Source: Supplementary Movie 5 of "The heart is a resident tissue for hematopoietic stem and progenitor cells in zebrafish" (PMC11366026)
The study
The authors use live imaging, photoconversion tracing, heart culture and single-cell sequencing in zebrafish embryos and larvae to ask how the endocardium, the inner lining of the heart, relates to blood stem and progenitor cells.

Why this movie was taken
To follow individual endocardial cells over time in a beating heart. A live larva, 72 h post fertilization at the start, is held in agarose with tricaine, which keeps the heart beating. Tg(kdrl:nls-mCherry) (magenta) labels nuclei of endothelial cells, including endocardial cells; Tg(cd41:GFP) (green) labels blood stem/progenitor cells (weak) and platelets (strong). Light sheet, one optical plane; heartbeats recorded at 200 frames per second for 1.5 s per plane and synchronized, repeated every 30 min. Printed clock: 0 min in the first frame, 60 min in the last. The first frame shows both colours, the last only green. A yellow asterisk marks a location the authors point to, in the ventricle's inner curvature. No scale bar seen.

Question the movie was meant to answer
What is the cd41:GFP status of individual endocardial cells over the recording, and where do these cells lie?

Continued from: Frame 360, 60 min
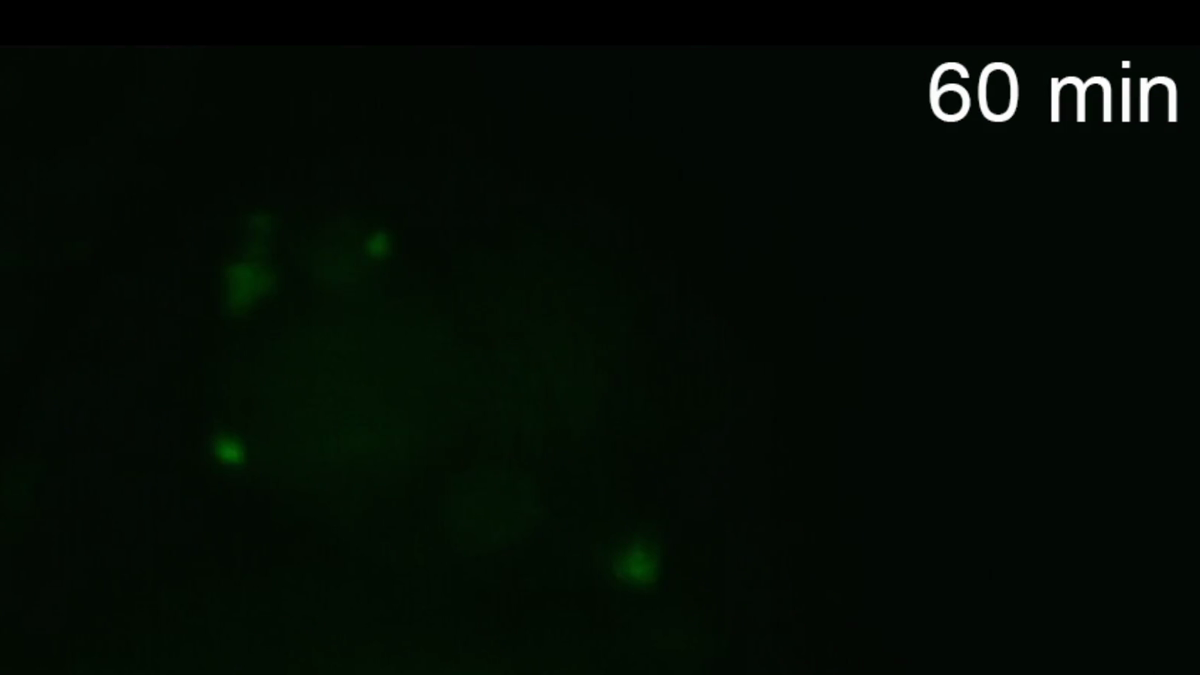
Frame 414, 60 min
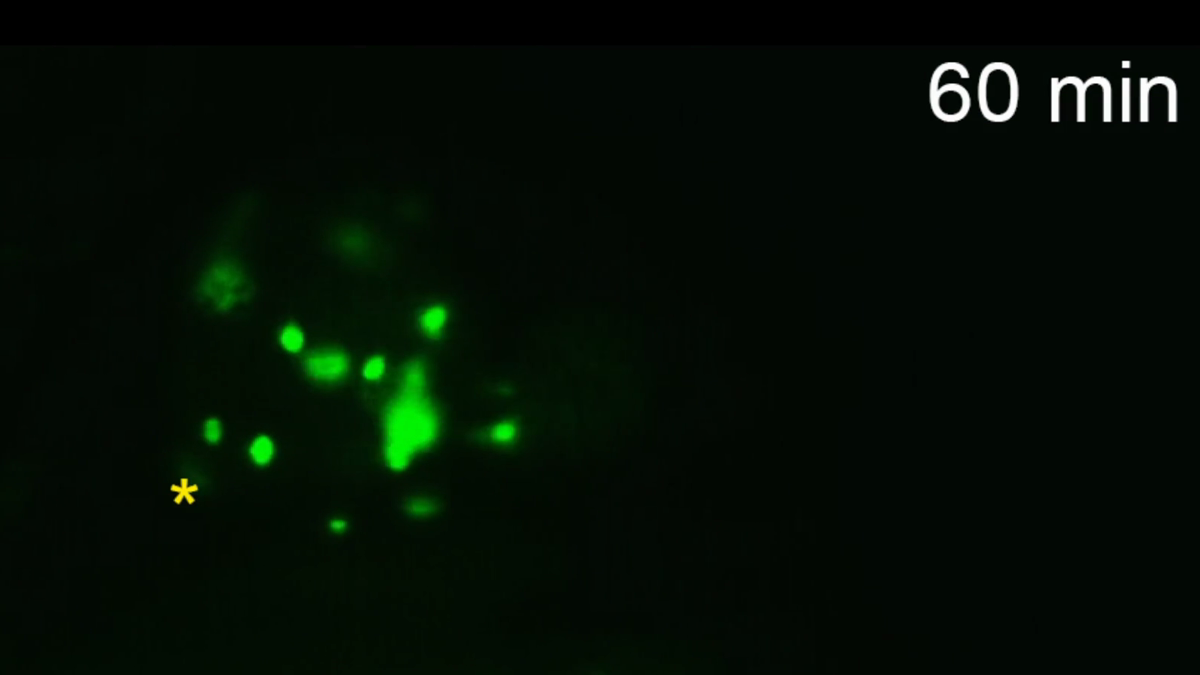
The ventricle relaxes and fills: blood enters first as a few blurred cd41:GFP cells, then abruptly as a crowd of strong ones, most likely thrombocytes. Beyond the canal, the earlier blurred signal vanishes at once, so it was probably not wall-bound there. Later a motion-striped cell shifts toward the ventricle, as inflow would carry it.

The compact spot near the inner curvature dims early, but its faint trace moves inward, lingers, then swings outward toward the mark. That repeats the pale nucleus's path, so the GFP probably belongs to that endocardial cell. The trace is almost lost late, however, making this weaker support than at 30 min. Such rapid dimming also shows how strongly focus limits any claim of reporter accumulation. The two bright cells nearest the mark at the end are newly arrived and probably blood.

The wall pair is still there: both members sharpen, stay side by side, then blur together. The GFP cell at the tip of the elongated nucleus dims as they brighten but remains faintly visible apart from them, so at least three weakly GFP-positive cells lie in this crowded group. The wall patch also persists, although a free cell passing against it may add to its final brightness.

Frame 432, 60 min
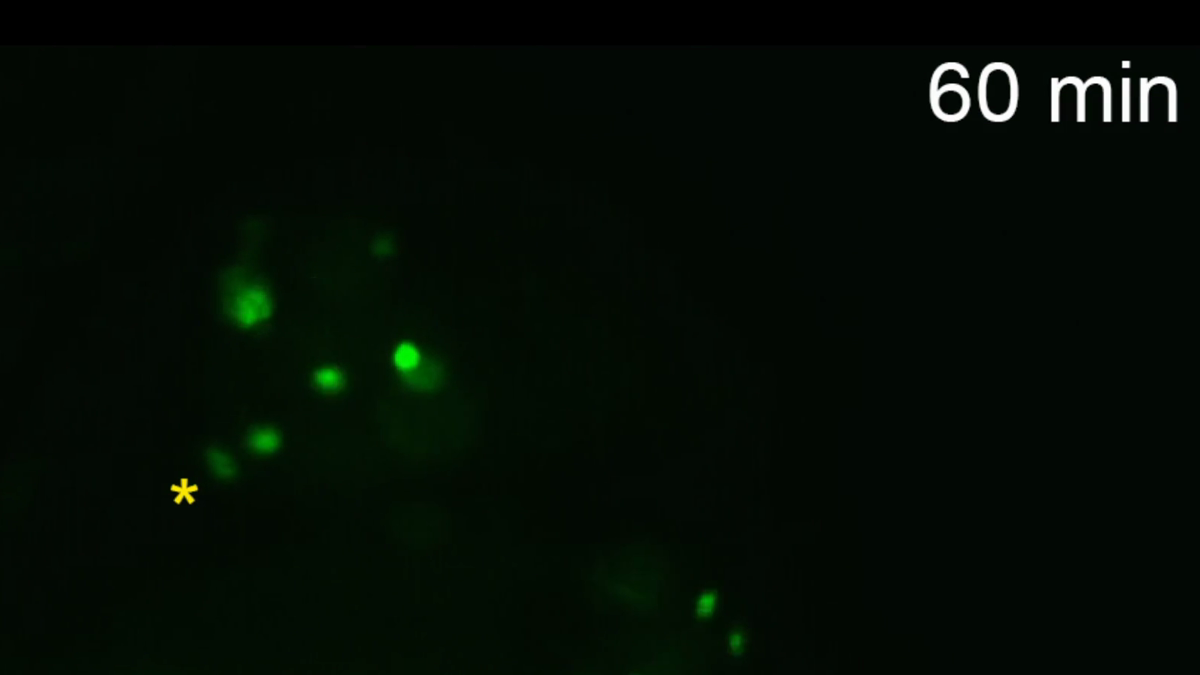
The ventricle contracts and clears most of its free blood cells, while the weakly cd41:GFP-positive cell near the inner curvature returns to view. The large GFP clump by the canal spreads into a streak directed away from the ventricle, a bright cell lies briefly where the canal lumen was, and both are lost within a few frames. In the two-colour sequence the same movement ran into the closing ring, so some thrombocytes are probably pushed back through the canal before it shuts. Strong cells later appear well outside the chamber, probably in vessels.

The weak spot is barely visible when the chamber is full, then brightens and shifts slightly inward from the mark, retracing the pale nucleus's path. Its earlier fading was therefore probably a focus change, and the GFP most likely belongs to that endocardial cell. Since this appears to be the same beat as in the two-colour sequence, the match links GFP to nucleus but is not a second test of persistence.

I was too quick to treat both bright cells nearest the mark as passing: one probably lingers and dims, so it may be slowed or loosely attached. The wall patch moves inward and gains a core, as an attached cell would. Signal absent at 0 min and present at 30 and 60 min fits reporter gain, but one plane cannot prove it.

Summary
The ventricle fills and contracts while its endocardium moves with the muscle and free cd41:GFP cells, probably thrombocytes, stream past. Each beat is shown with both markers and then again with GFP alone, which separates the two: blood cells streak and vanish, whereas wall cells retrace a path. At 0 min, two weakly GFP-positive cells sit among the crowded endocardial nuclei, and none is detectable at the marked inner curvature. At 30 min, what is probably the same pair remains, with one member linked to a nucleus. A bright inner-curvature nucleus now carries faint GFP, and with GFP alone the spot moves with the wall. At 60 min, a nucleus there looks clearly pale, and weak GFP follows its path. The pair comes into focus again, beside a third weakly positive cell. A ring of endothelial nuclei, probably the atrioventricular canal, opens as blood enters and closes early in contraction, with brief backflow as it shuts. Brightness changes within a beat reflect focus and motion, not new GFP, and the jumps that end the 0 and 30 min beats are restarts of the same beat.

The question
The movie answers this partly. An endocardial cell at the ventricle's inner curvature is probably cd41:GFP-negative at 0 min and weakly positive at 30 and 60 min. With GFP alone, its best signal above background rises from about 1 grey level or less to about 40 and then about 80, while the wall pair peaks at a similar level each time (about 135 to 155), so an overall gain in brightness does not explain it. Equally bright nuclei without GFP argue against bleed-through. Two other weakly positive cells lie in the crowded group from the start, and most endocardial nuclei remain negative. The pattern fits reporter gain, but no nucleus as bright as the positive one is seen there at 0 min, so a different cell may have entered the plane. Shifting focus and gaps of 30 min leave both the cell's identity and true switch-on unproven. Nor does overlap with a nucleus prove that the paired cells are endocardial: another movie of this study shows strong cd41:GFP cells held against the ventricular endocardium. No cell is seen leaving the wall.

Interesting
First, the inner-curvature nucleus looks rounder and larger at 30 and 60 min than the small, flat nuclei seen there at 0 min. The cell could be rounding before release, as in endothelial-to-haematopoietic transition elsewhere, or entering division. My confidence is low, since its mCherry is saturated, which exaggerates size, and a different plane could explain it. Volumetric imaging with membrane and cell-cycle reporters would test it.

Second, a GFP patch lies by the wall near the crowded nuclei, faint at 0 and 30 min and stronger at 60 min, without a clear nucleus of its own. It could be a thrombocyte or progenitor lodged on the lining. Persistence is moderately sure, identity unsure. Photoconverting endocardium beforehand would separate origin from attachment.

Third, as the canal closes at 60 min, GFP-bright blood beside it fans back into the narrowing ring, so closure does not fully prevent backflow. Reversing flow at this canal is known from the second and third days and is needed for normal valve formation (PMC2773122). I am moderately sure of the direction, since it is seen once, in one beat and one plane. Synchronized volumes with tracked blood flow would test it.

